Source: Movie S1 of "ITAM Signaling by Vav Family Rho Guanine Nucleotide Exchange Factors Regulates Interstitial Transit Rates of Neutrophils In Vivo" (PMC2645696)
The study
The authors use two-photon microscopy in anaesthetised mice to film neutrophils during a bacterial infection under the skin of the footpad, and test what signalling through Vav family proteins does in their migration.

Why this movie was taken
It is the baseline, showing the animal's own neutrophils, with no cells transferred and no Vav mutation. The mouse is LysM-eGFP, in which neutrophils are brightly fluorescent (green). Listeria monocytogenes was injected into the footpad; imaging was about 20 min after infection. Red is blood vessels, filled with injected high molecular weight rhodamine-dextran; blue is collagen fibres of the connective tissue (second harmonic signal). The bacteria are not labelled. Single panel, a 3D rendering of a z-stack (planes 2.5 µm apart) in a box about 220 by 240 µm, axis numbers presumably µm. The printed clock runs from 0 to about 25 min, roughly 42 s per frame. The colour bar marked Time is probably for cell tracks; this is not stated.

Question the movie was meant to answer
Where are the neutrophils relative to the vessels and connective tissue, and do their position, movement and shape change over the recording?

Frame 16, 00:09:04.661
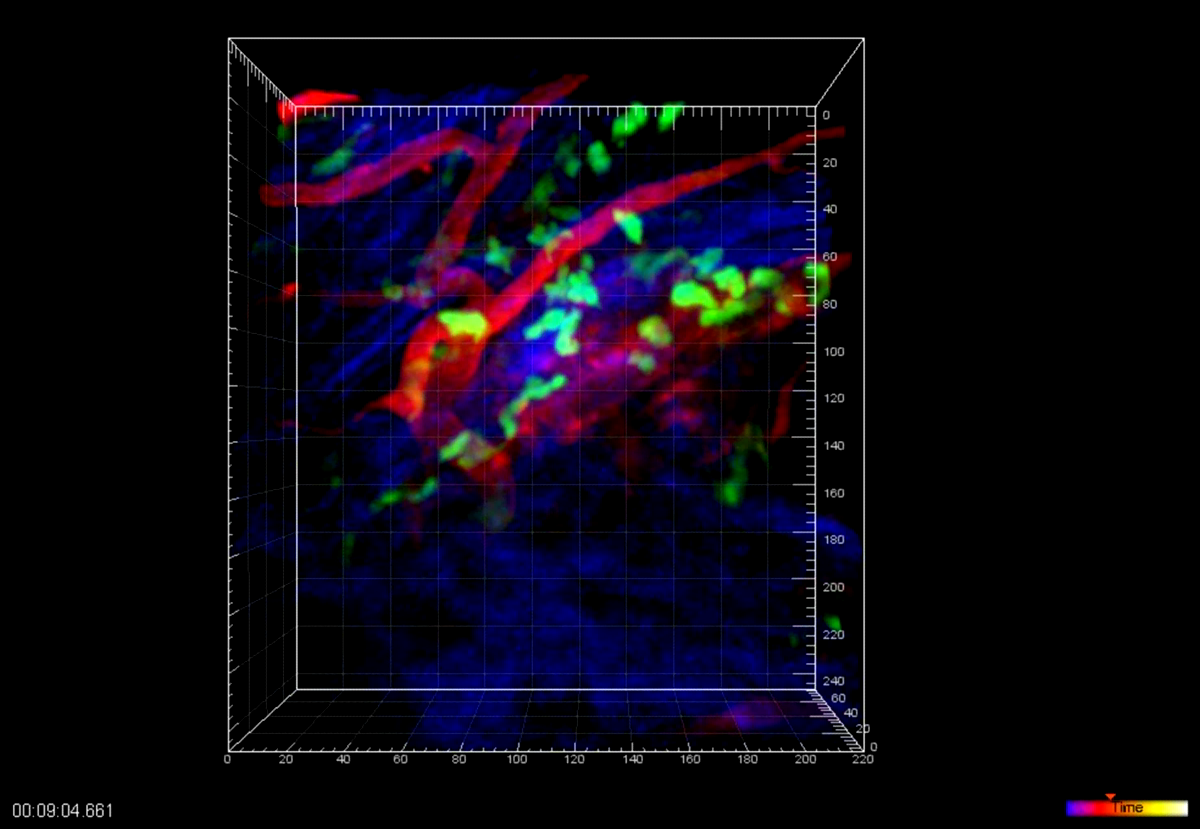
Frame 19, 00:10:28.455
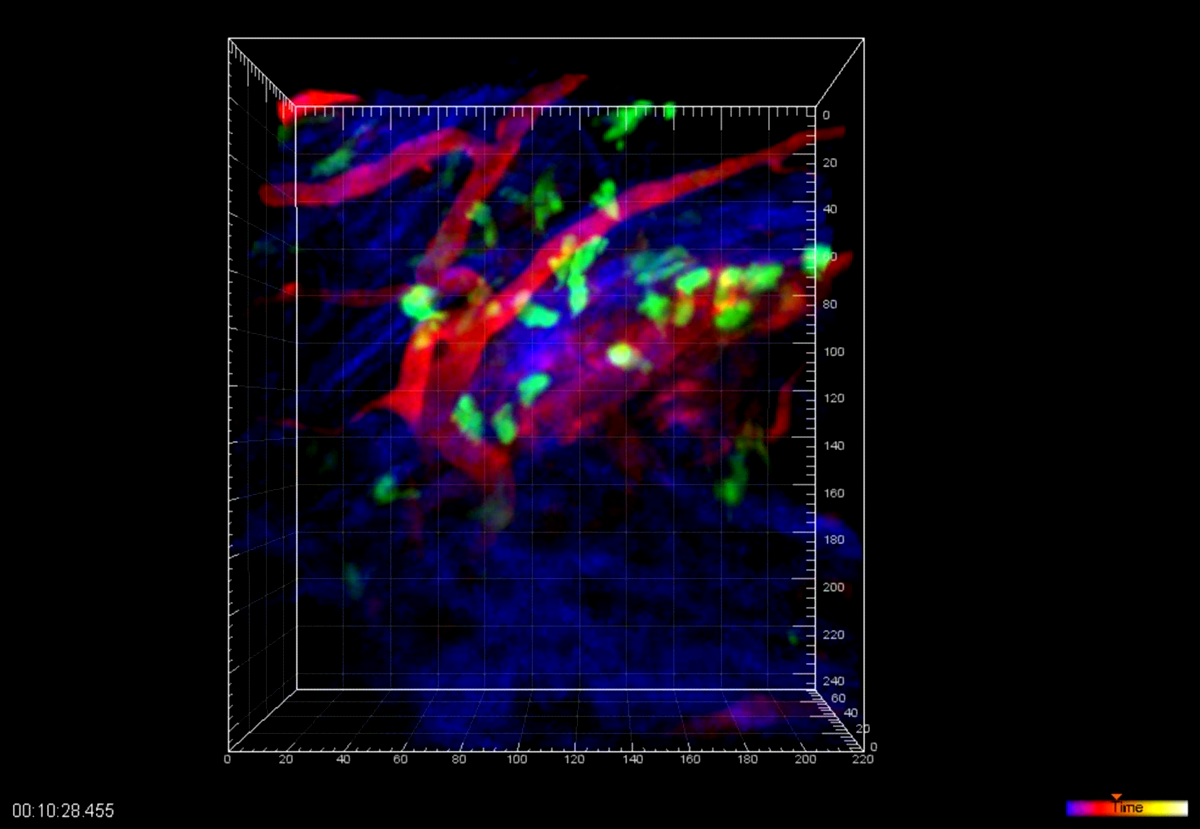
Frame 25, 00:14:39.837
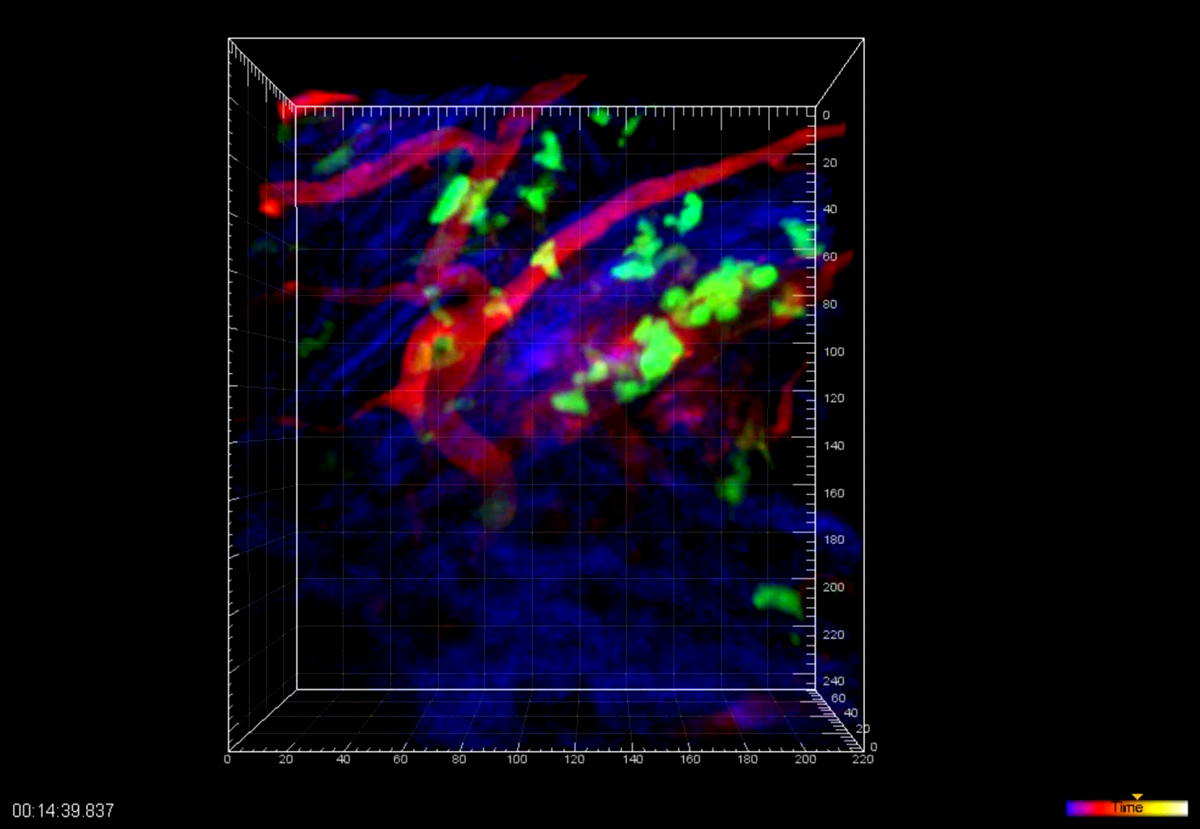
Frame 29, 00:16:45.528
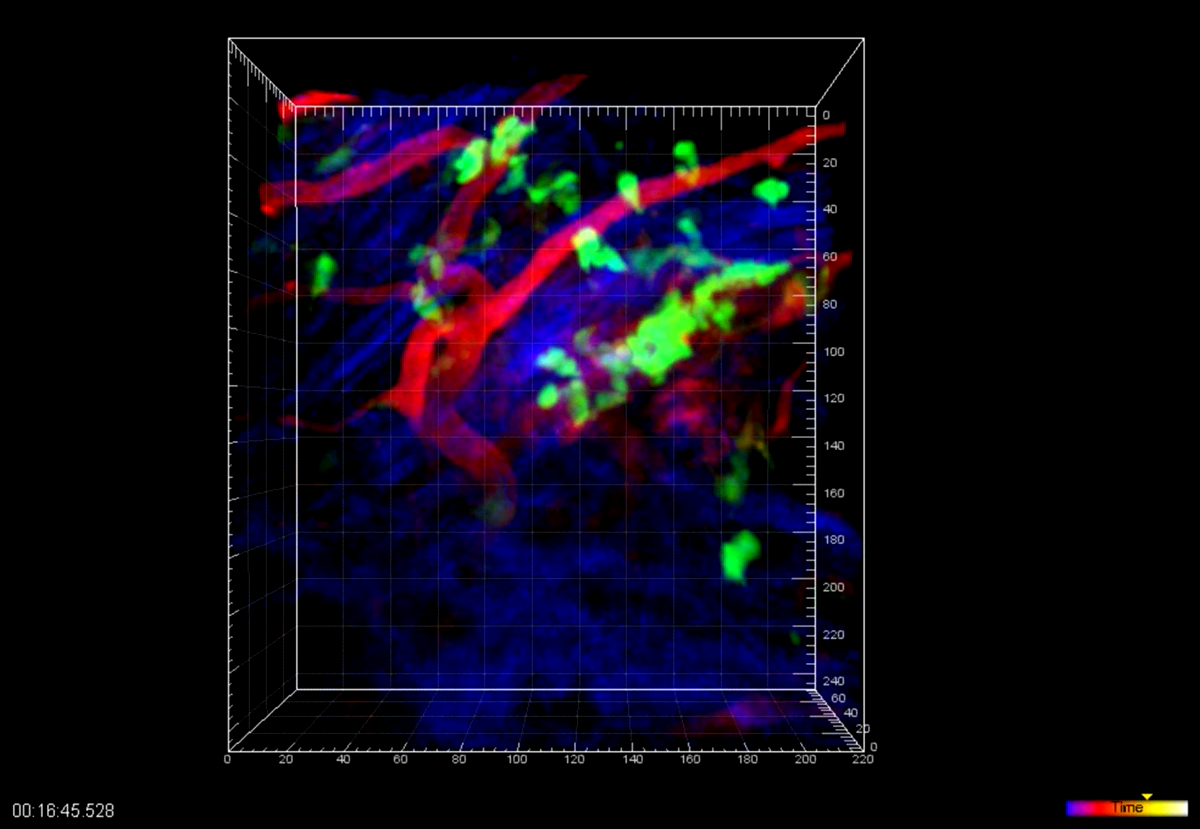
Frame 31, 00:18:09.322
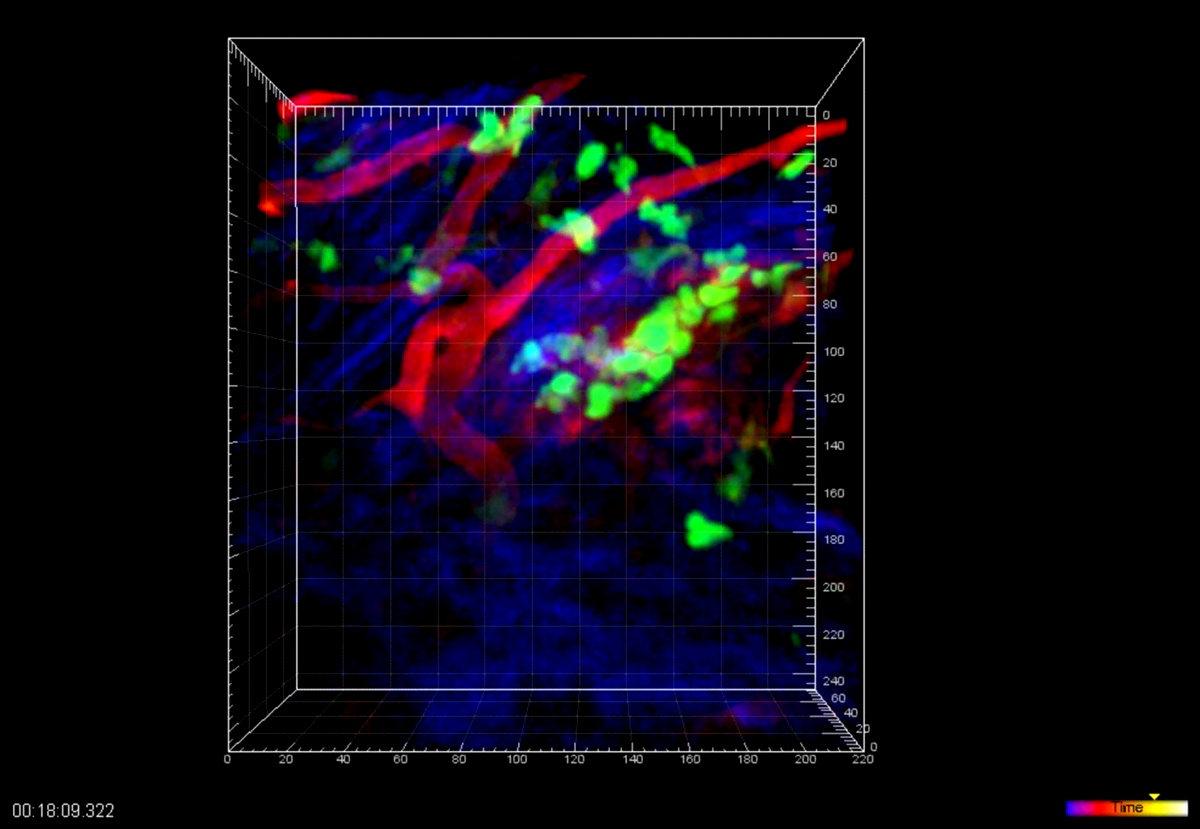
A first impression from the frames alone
The mid-venule refills from one small site, starting beside a single bright neutrophil. Seen: at 10:28 one bright compact neutrophil lies over a mostly emptied mid-venule and overlaps strong dextran signal. It has a neighbour by 11:10, several by 11:52-12:34, and by 14:39-16:03 a dense row has grown outward from about the same place. The far-end cluster does not shrink during the main refilling. Known: in other inflamed venules, neutrophils often leave at preferred hot spots. Inference: this could be an exit hot spot, or early arrivals could promote arrest or exit of later ones. Ascent from deeper tissue or crawling along the venule from outside the volume would look the same in this projection. The notes report the refilling but not its point-like start.

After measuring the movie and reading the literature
Vessel refills with neutrophils, but not from one point
After the first neutrophils leave a stretch of blood vessel in an infected mouse footpad, more gather there, but the four clearest newcomers first show up at four different places up to about 30 µm from the first one, and the site had not been empty.

First, what cannot be tested: this is one rendered projection of one vessel, with 42 s between stacks. Depth, the vessel wall, flow direction and the moment of crossing are not visible, so neither an exit hot spot nor recruitment by early cells can be shown. 

Seen. The refilling is real. After removing six duplicate frames, green occupancy in the mid-vessel falls nearly to zero at 9-10 min and rises from frame 19 to more than half by frames 25-29, at three thresholds. The bright frame 19 signal is not the red/blue display step that falls at the same time: green rises 17-fold, red and blue about 15-20%. The far-end cluster does not shrink. 

The point-like start does not hold. The site already carried a dim neutrophil in frames 15-17, 18 px from the bright cell's position, and that bright cell could even be part of the same object. All four clearly separate newcomers appear at different places, the later three about 19, 12 and 32 µm from the first, spanning 45-55 µm. This is no tighter than random in the zone (p=0.36), while the test recognises a simulated single site in 99.5% of trials. Nor are newcomers nearer to existing cells than random empty spots (combined p=0.47). Evidence the other way: adding two ambiguous cells gives p=0.02-0.27 depending on zone, and four cells give little power. So a one-cell-wide source is unlikely, but a broad preferred segment remains possible. 

Inferred. I favour scattered arrest from the blood (about 50%), because both mid and far areas grow. But my stronger argument failed a check: every newcomer has an earlier cell within 18-36 px, reachable at 9-21 µm/min, within single-step speeds in Fig. 2B. Crawling in (30%) is therefore a serious rival; the far group does shift about 10-12 µm towards the middle over frames 15-24, too little to fill it alone. In Movie S2, three green cells settle at separate fixed positions, a weak comparison. Both waves peak at similar positions, but their match is not above a shift null (p=0.22). 

The paper reports adhesion to endothelium and later extravasation; its two figures plot interstitial motility and shape, not arrivals. In vivo hot spots at one or two per 100 µm (PMC6456621) and a second wave settling near the first in vitro (PMC10407253) are already published with better resolution. Nothing here goes beyond them.

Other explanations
1. Crawling in, from the far end or from leftover cells, luminal or perivascular (30% as main source). For: all four newcomers could be reached at 9-21 µm/min; the frame 20 cell's nearest predecessor is a far-end cell (36 px), the frame 23 cell's is a leftover cell to its lower left (36 px); far group shifts about 28 px (10-12 µm) towards the middle over frames 15-24 by profile matching, with correlations 0.59-0.94; sloping band in kymograph. Against: far area does not fall, far centroid moves only 388 to 384 px, too little to fill the middle alone. 
2. Narrow arrest or exit hot spot (7%). For: the six-cell version is nearly clustered; occupancy peaks of both waves are at s=290 and 284. Against: spread of the four first appearances; wave match r=0.37 not above shift null (p=0.22), second wave follows the red vessel profile (r=0.63). Exit itself is not resolved. 
3. Early adherent cells recruit later ones (5%). For: the frame 19 cell touches a dim cell, and the frame 21 cell's nearest predecessor is the frame 19 cell (32 px). Against: no closeness beyond chance (p=0.47); causation untestable. 
4. Rising from deeper tissue, or a dim cell becoming visible (8%). For: at frame 19 the bright object is 18 px from the dim one. Against: part of the dim object persists unchanged. Not excludable without z slices.

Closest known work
Nearest, PMC6456621 (opened at matching passages): two-photon imaging of stimulated cremaster venules; neutrophils repeatedly cross at hot spots, usually one or two per 100 µm, which merge and lose importance as inflammation grows. Same: uneven use of vessel. Differs: crossing is resolved there and not here. 
PMC10407253 (opened at passages): cultured endothelium; second-wave neutrophils lie nearer first-wave cells than random points and primary adhesion promotes secondary transmigration. Differs: in vitro, two labels; here newcomers are not nearer than random. 
PMC9827561 (opened at passages): hot spots set by uneven ICAM-1 in vitro. 
PMC9672103 and PMC10503216 (abstracts only): mast-cell-directed and ICAM-2-regulated hot spots. 
Left as new: nothing beyond one descriptive example of refilling in infected footpad.

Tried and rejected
Duplicated frames 2, 10, 18, 26, 34 and 42 dropped. Display steps at frames 5-6 and 18-19 rejected as cause of the frame 19 signal. Automatic linking: at a 26 px gate 3 of the 4 newcomers are unlinked (frames 20, 21, 23), at 40 px 2 of 4 (frames 21, 23), and the frame 19 cell is linked at both; many false births from split clusters, so birth counts were not used. My first argument that the newcomers were too far from any predecessor to have crawled was withdrawn after a check. Wave-to-wave match not significant. Positive controls: simulated single site found in 99.5%; a synthetic 12 px drift recovered exactly.

